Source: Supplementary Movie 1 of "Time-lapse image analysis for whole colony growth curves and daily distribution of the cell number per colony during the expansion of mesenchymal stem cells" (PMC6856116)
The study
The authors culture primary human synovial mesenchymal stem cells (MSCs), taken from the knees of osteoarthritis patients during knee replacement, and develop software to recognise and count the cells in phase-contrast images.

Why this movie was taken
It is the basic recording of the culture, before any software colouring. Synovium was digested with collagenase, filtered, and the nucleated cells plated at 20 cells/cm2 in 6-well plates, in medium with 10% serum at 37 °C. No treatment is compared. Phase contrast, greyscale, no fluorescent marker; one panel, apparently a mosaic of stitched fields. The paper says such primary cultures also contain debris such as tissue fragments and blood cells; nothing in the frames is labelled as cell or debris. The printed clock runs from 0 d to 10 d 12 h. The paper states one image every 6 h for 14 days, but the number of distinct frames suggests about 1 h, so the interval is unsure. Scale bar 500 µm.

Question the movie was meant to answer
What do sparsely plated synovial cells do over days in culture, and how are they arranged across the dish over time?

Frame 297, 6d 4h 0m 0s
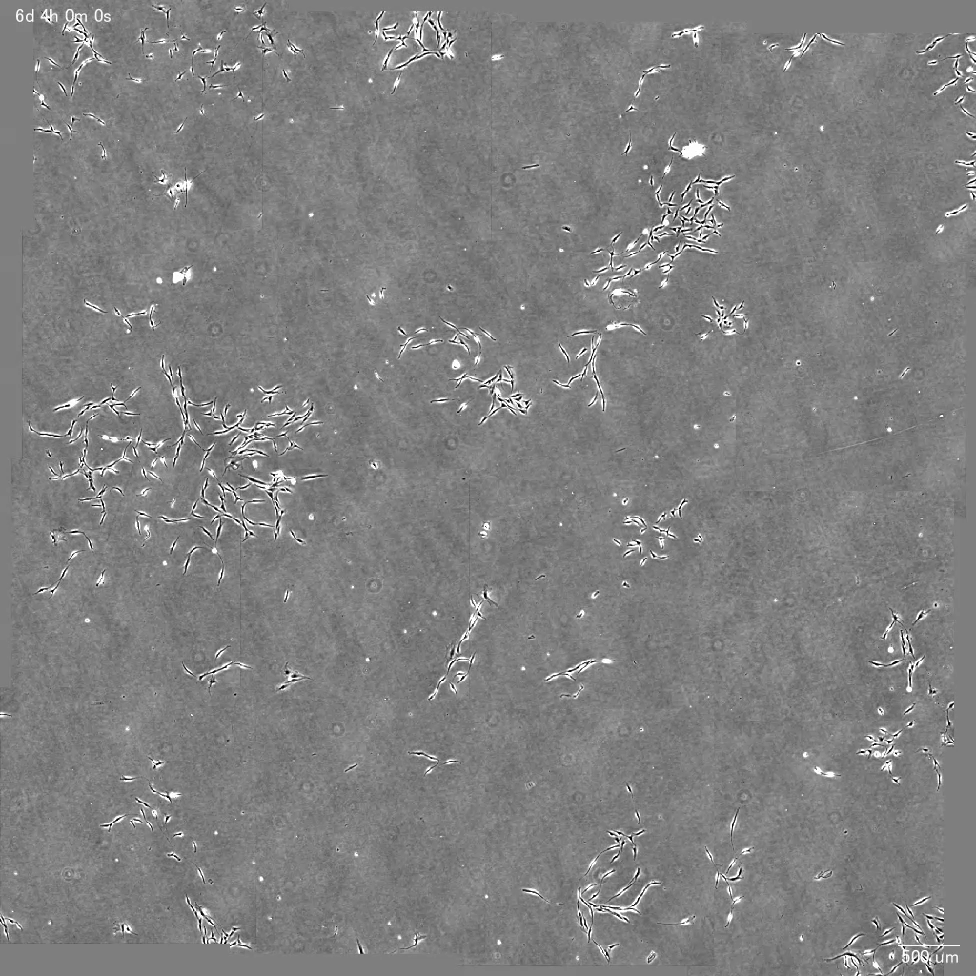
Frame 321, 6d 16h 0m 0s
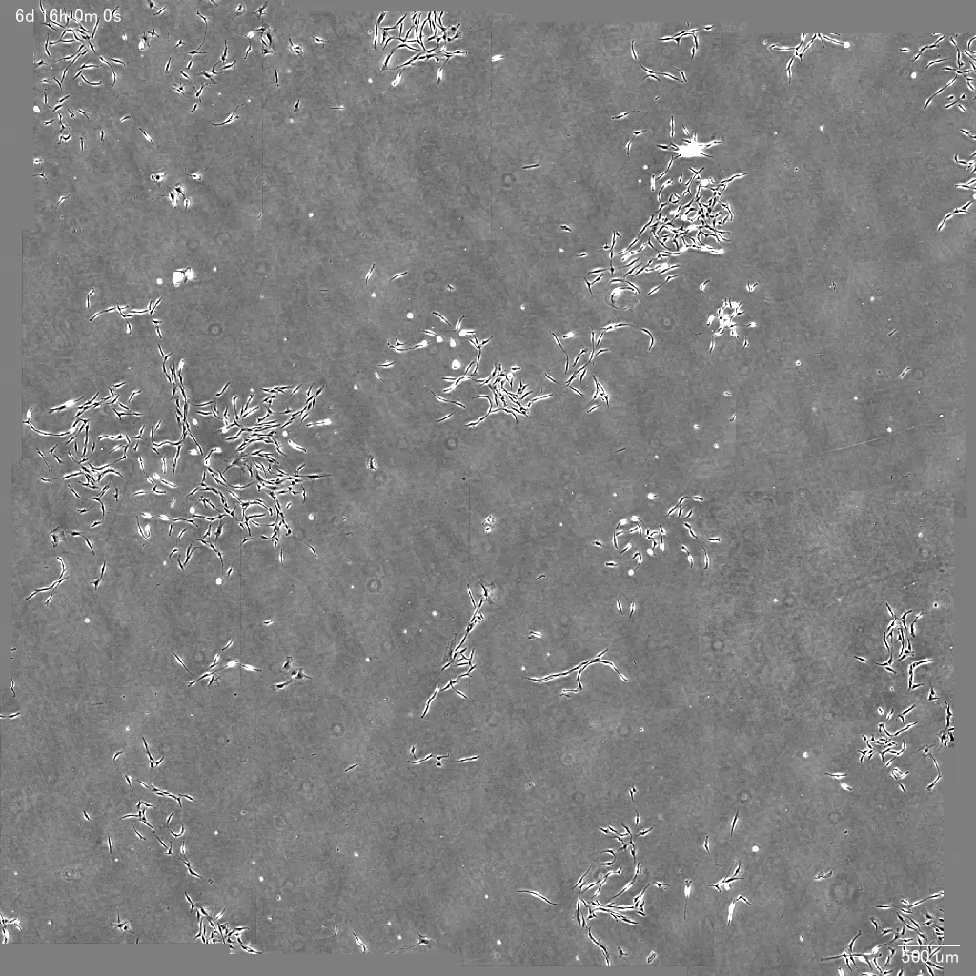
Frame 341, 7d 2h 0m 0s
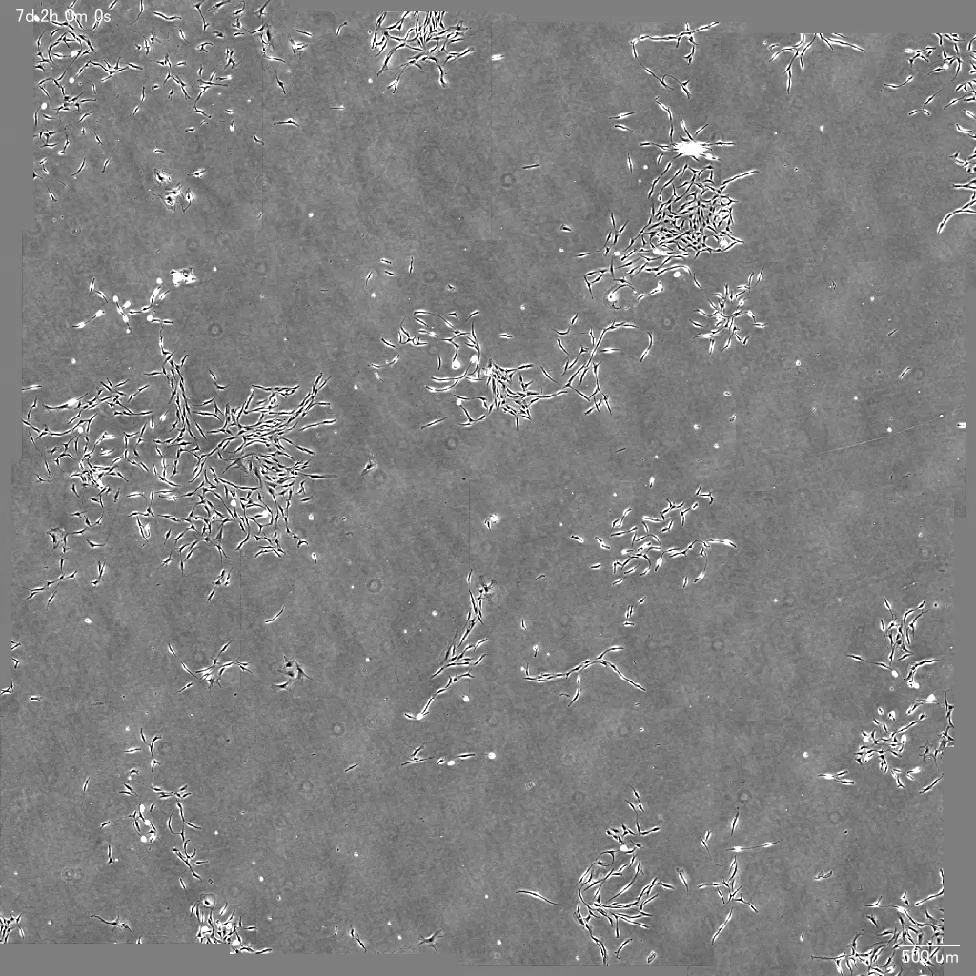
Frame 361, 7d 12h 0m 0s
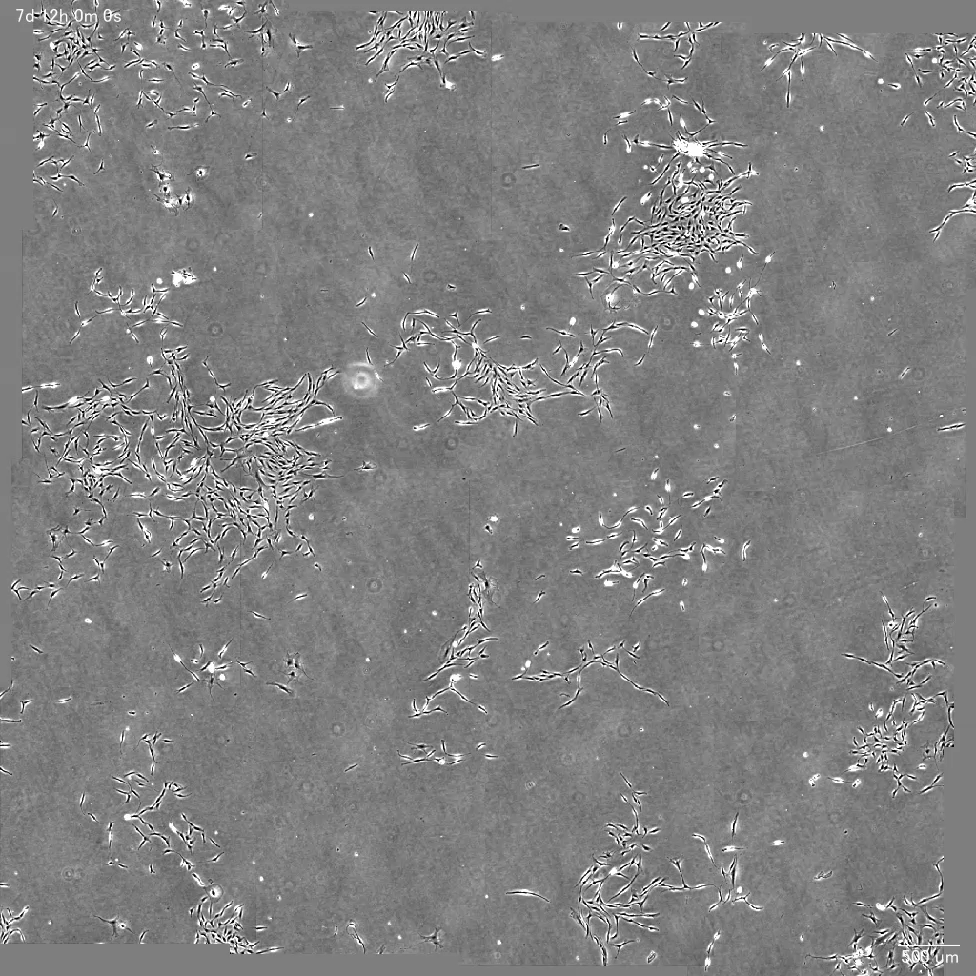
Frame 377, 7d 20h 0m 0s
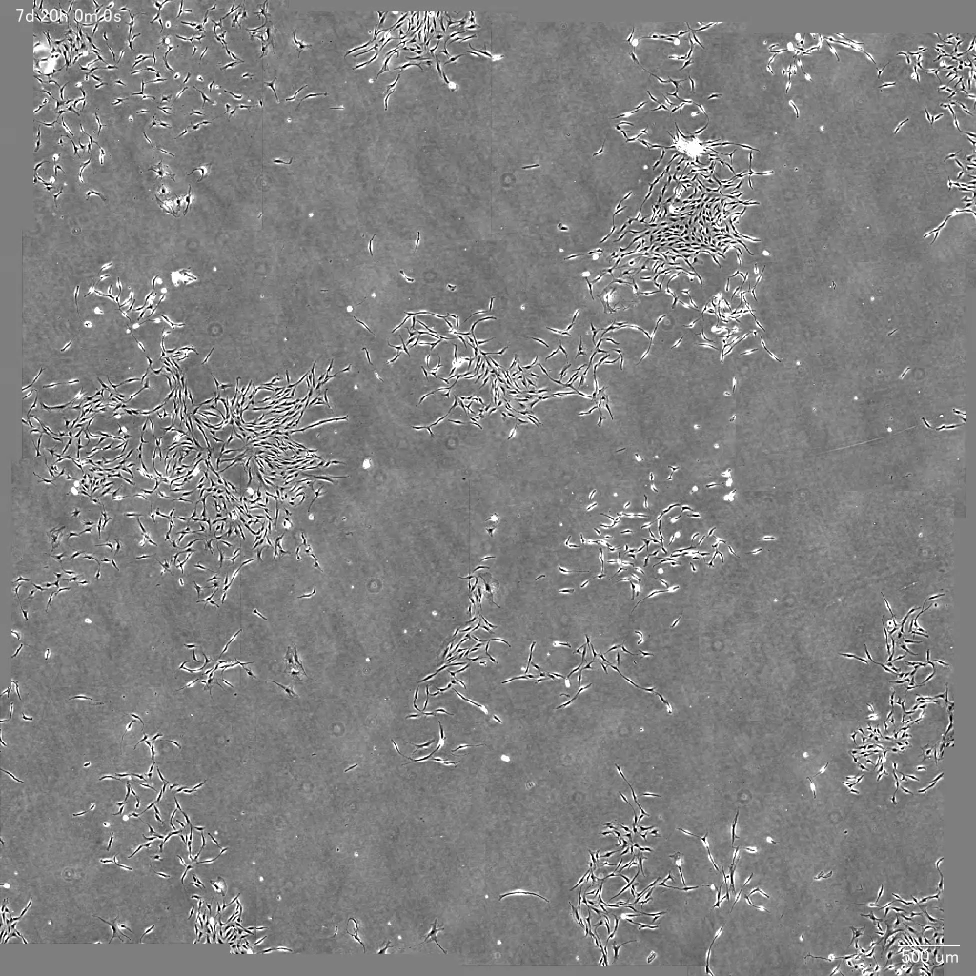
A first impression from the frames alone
Cells within a clone round up in repeated waves while clones stay out of phase. Seen and noted: cells of one clone turn bright and compact together, then re-spread as more spindles, and the episodes recur about 17-20 h apart on this clock. Different clones do so at different times. That argues against a shared trigger such as a medium change. Known: sister cells inherit correlated cycle timing in other mammalian cells. What remains open is why synchrony stays visible at clone sizes of roughly ten to twenty cells, several generations after the founder. Inherited timing or local coupling between neighbours could do this.

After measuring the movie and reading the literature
Sibling cells divide in waves in some colonies
In one recording of human knee-lining stem cells, cells of three closely watched colonies round up and divide in repeated waves, each colony on its own schedule, as expected if related cells simply started together and have regular cell cycles.

The question was whether cells of one colony round up together, repeatedly, and what that says about how they keep time. What could not be tested comes first: the cause. There are no complete lineages beyond eight cells, no cycle reporter, and only one recording, because Movie 2 is the same field with colony labels.

The waves themselves are seen in three of the four places named. Most clearly, in the loose colony right of centre, two cells divide at frames 196 and 203, their four daughters at 227-233, eight granddaughters at 256-264 and about sixteen at 281-296. All 14 cells tracked in the first three cohorts divided, so the bright compact shape is mitotic rounding there. The rosette brightens at about 238, 276 and 316, and the cells above the left colony at about 242, 274, 307, 345 and 381. The isolated pair was not resolved. Spacing in the loose colony lengthens from about 15 to 20 h on the printed clock, not a fixed 17-20 h, and that clock is doubtful: Fig. S2 is stamped every 40 min, which fits the stated 14 days exactly.

Across 27 labelled colonies, rounding events avoid each other at lags of 20-23 frames and recur at 36-39, with no such pattern between colonies. Only 6 of 27 are individually significant, more than chance but a minority, and the rosette is not among them. The automatic events are impure: about 14 of 24 sampled were clear divisions. Synchrony fades with time. Out-of-step colonies argue strongly against a medium change, as the first reader said.

What the reader left open is less puzzling than suggested. Twelve complete cycles in one colony vary by about 6%. Independent cycles of that spread, starting from the two observed mothers, give 8- and 16-cell cohorts as tight as seen. This is a consistency check in one colony; later cohorts look broader. Sisters differ by one or two frames, so inherited timing may add to it, but six pairs cannot show that. Neighbours from different colonies give 1.14 (z 1.6) under the better null and 1.17 (z 2.7) under a cruder one, so local coupling is unresolved.

The source paper does not report this; all six figures plot daily counts, morphology or validation. A 2026 study of 32 bone marrow stromal colonies reports the same fading division waves with full lineages and raises the same question. What remains new is a small case in primary synovial cells.

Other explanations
1. Shared trigger such as a medium change: about 3%. Against: three colonies out of step; between-colony ratio 1.02 at lag 0-3 (z 1.0) with no cycle-length peak. 
2. Local coupling between neighbours: about 10%. For: near same-colony pairs (15-40 px) are most synchronous, 1.23 (z 5.8), but relatives also lie close. Neighbours from different colonies at 15-40 px: 1.14 (z 1.6) with the field rate preserved, but 1.17 (z 2.7) at 15-60 px under a cruder null. Inconclusive; mislabelled colony borders would also raise it. 
3. Inherited cycle-length correlation beyond common descent: about 35% as a contributor (not exclusive with the main explanation). For: six sister pairs differ by 1-2 frames (intraclass estimate 0.64). Against: six pairs only, and independent low-variance cycles fit. 
4. Rounding without division, focus or saturation as cause of the waves: about 3%. For: about 10 of 24 sampled automatic events show no clear division. Against: 14 of 14 tracked in colony 20 divided. 
5. Circadian gating: about 5%. Time base unsure and colonies out of step; a separate free-running clock per colony is not excluded.

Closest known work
Nearest: PMC13473582 (opened). 32 single-cell-derived human bone marrow stromal colonies traced to seven generations; stepwise growth from synchronised mitoses, strongest early, division times weakly lengthening; synchrony exceeds an uncorrelated branching model, implying kin correlation; contact and density judged unlikely. Same phenomenon and same open question. What is left as new here is only the cell source (primary human synovium) and the direct view of several colonies in one field out of step. 
PMC6447157 (opened): bone marrow stromal colonies, asynchronous twins, proximity not linked to heterogeneity. 
PMC7018508 (opened): cycle-length correlations to second cousins in neuroblastoma and mouse embryonic stem cells, not due to spatial trends. 
Search abstracts only: PMC6299096, PMC9822260 (lineage correlations), PMC4299496 (circadian coupling).

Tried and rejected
Movie 2 as an independent repeat: rejected, same recording. Colony dot counts as growth staircases: steps visible in several colonies but rounded cells are missed, causing dips, so events were used. Global-trigger test: negative. A flat jitter null gave distant-colony excess 1.07 (z 5.9); with the field rate preserved it was 0.97 (z -2.5), so it was a rate artefact. Local coupling across colony borders: inconclusive. One fixed 32-frame period for all: rejected, best-fit periods vary. An earlier reading that paper colony 36 showed no waves by eye came from a crop that cut it off; corrected in a check. Purity of automatic events: only about 14 of 24 clearly divisions. Still not run: full lineages of further colonies.

